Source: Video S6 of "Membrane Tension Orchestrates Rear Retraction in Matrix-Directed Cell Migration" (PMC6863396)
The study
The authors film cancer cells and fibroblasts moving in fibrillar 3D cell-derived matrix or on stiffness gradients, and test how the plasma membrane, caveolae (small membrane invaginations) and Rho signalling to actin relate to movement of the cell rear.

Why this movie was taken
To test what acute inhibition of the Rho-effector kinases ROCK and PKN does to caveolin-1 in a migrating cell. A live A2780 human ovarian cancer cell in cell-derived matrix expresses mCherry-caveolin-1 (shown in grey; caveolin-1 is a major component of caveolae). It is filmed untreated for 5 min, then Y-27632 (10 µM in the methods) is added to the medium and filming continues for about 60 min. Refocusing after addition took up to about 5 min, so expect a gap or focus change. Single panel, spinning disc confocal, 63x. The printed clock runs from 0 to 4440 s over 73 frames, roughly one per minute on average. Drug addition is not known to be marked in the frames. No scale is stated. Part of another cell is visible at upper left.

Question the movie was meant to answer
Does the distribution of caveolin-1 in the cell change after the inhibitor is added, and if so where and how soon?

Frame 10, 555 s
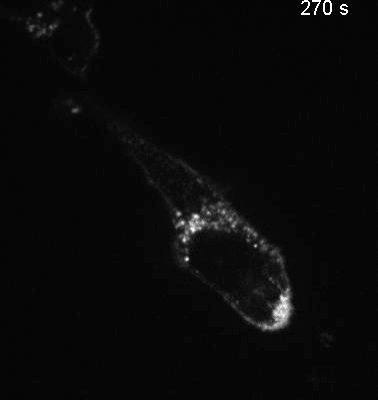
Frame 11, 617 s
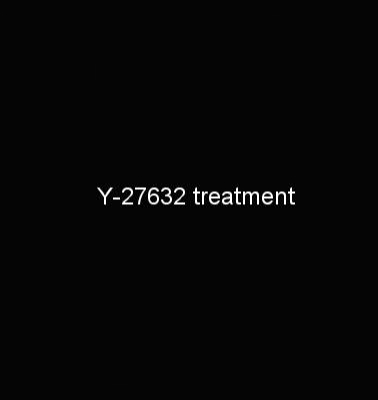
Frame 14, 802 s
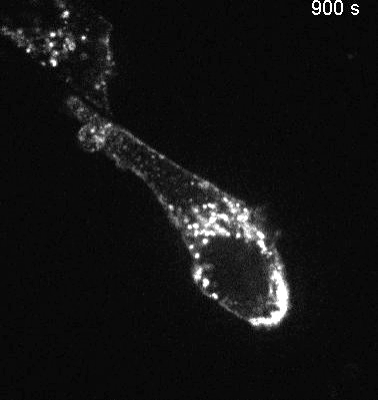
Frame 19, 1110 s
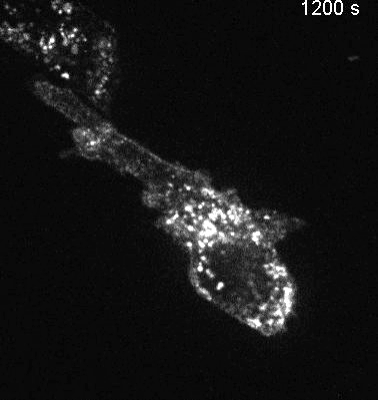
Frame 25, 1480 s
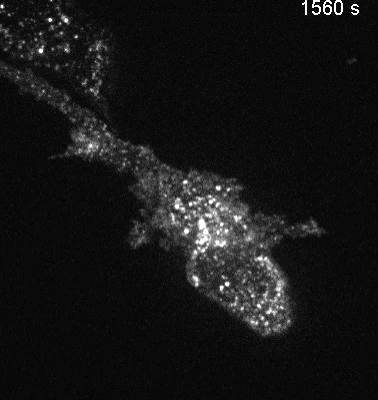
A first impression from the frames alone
Protrusion starts before the cap breaks, so new membrane demand could be what empties it. Seen: a faint ruffle is already visible at the shoulder at 900 s on the printed clock and is clear at 960 s, while the rear crescent is still dense. The crescent loosens afterwards (about 1020-1200 s), as both flanks sprout processes and the outline spreads. Known: caveolae flatten when membrane tension rises, and Y-27632 often releases Rac-driven protrusion. Inference: the trigger may be tension or area demand created by protrusion at the front and flanks, rather than direct loss of contractility at the rear. These routes predict different results when Rac is also blocked. The order rests on one cell, and the earliest response is hidden in the gap.

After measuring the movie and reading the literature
Flank ruffling and caveolin loss: order unresolved
In the one cell filmed with a Rho-kinase inhibitor, the flank ruffles and the rear caveolin cap breaks up over the same few minutes, and an unfilmed gap and a saturated display prevent anyone from saying which began first.

The test this claim needs cannot be run on this movie. In one A2780 cell, a ruffle at the flank is seen while the rear caveolin-1 cap still looks dense after Y-27632, and the reader proposed that protrusion empties the cap. Deciding that requires seeing which starts first. Nothing was filmed between 270 and 900 s.

What is seen is real. Nubs sit on the shoulder in the first frame after the drug, the ruffle is clear a minute later, and the crescent fragments over 1020-1200 s. Visible area grows 31% by 1860 s.

The cap's density is not measurable. The display was brightened about threefold across the gap and 584 rear pixels are at the ceiling at 900 s; at that gain the pre-drug cap would peak near 703 on a 255 scale. A cap that had lost much of its signal would look the same. It had already changed shape.

After 900 s the order depends on how one measures. Of 104 pairings of cap and protrusion measures, cap loss came first in 52, tied in 29 and came second in 23 at a quarter of the change, and split 31, 37, 36 at 15%; median differences were at most half a frame. An earlier calculation of mine had the cap leading. I withdraw it.

The likelier account is a common cause: kinase inhibition weakens the rear and frees the flanks together. This is inference. Supporting it, rear advance was slow at 900-1020 s and reversed, and the cap did not return when visible area later fell. In one cytochalasin D cell the cap weakened as area fell 11%. Against it, the rear was slowing before drug, and it advanced again late with no cap. One focal plane, possible drift and continuing drug limit all of this.

The source paper reports cap loss within 10 min, and 23 cells at 30-60 min, which carries no order. Its Fig 7A outlines show flank processes beside a dispersed cap, and Fig S4O a branched cell, without timing. Its Flipper-TR plot as labelled runs opposite to its text, so I rest little on it.

The nearest paper, PMC11509677, already proposes that dominant front protrusion raises rear tension and flattens caveolae. What is left is a question of minutes, to be asked with protrusion blocked, no gap and no saturation.

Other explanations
1. Protrusion-driven area or tension demand triggers the loss (the reader's idea): about 20% as main trigger; a larger chance as a contributor. FOR: nub visible at 900 s, area +31%; 23 of 104 measure pairs at 25% and 36 of 104 at 15% put protrusion first; hypo-osmotic medium, which the paper uses to raise tension, dims a cap by the first filmed minutes (1 cell, by eye); Rac protrusion can raise tension at long range in other cell types. AGAINST: no consistent lead, no cap recovery when visible area falls, mmc8 loses cap without net spreading.
2. Focus change or flattening mimics dispersal: about 15% as main cause. FOR: refocus in the gap, nucleus void fills after about 1300 s. AGAINST: void still dark (0.35-0.41) at 900-1080 s while the crescent breaks; paper quantifies loss in 23 cells.
3. Bleaching or long imaging: about 3%. Frame mean does not fall, 19.1 to about 21-22; Methods describe untreated cells left 1 h as control.

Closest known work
PMC11509677 (opened), nearest: proposes that when front protrusion dominates over rear retraction, rear tension builds and caveolae flatten; Y-27632 blocks return of caveolae to the rear after hypo-osmotic shock. Same idea, stated as a model; differs: RPE1 cells, no acute-drug timing in the passages read.
PMC6863396 (source, opened): same movie, drug and cap loss; no ordering of protrusion against it.
PMC13279283 (opened): Rac protrusions raise membrane tension at long range; Y-27632 does not stop protrusion or the tension rise. Same route; the search for 'caveol' returned no passage.
PMC8076160 (opened): myosin II inhibition, not Arp2/3 inhibition, alters cytoplasmic caveolin-1 vesicles; not a rear cap.
PMC5552771 (abstract only): hypotonic tension and caveolar flattening.
Left as new: only the question of order within minutes of the drug, which this movie cannot answer.

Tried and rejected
My own first conclusion that cap loss leads protrusion: withdrawn after 104 measure pairs gave 52 cap first / 29 tie / 23 protrusion first at 25%, and 31 / 37 / 36 at 15%. Rim 95th percentile: clipped. mmc6 segmentation: unstable twice, judged by eye. Drift across the gap from the neighbour: poorly determined, about 19, 16 px. Debris tracking failed. mmc4: brightfield, no control. Neighbour cell: its rim blurs over 900-1080 s without obvious processes on that edge, but it is cut by the frame and was judged by eye, so it is not counted. Searches found no paper timing protrusion against rear caveolae loss.

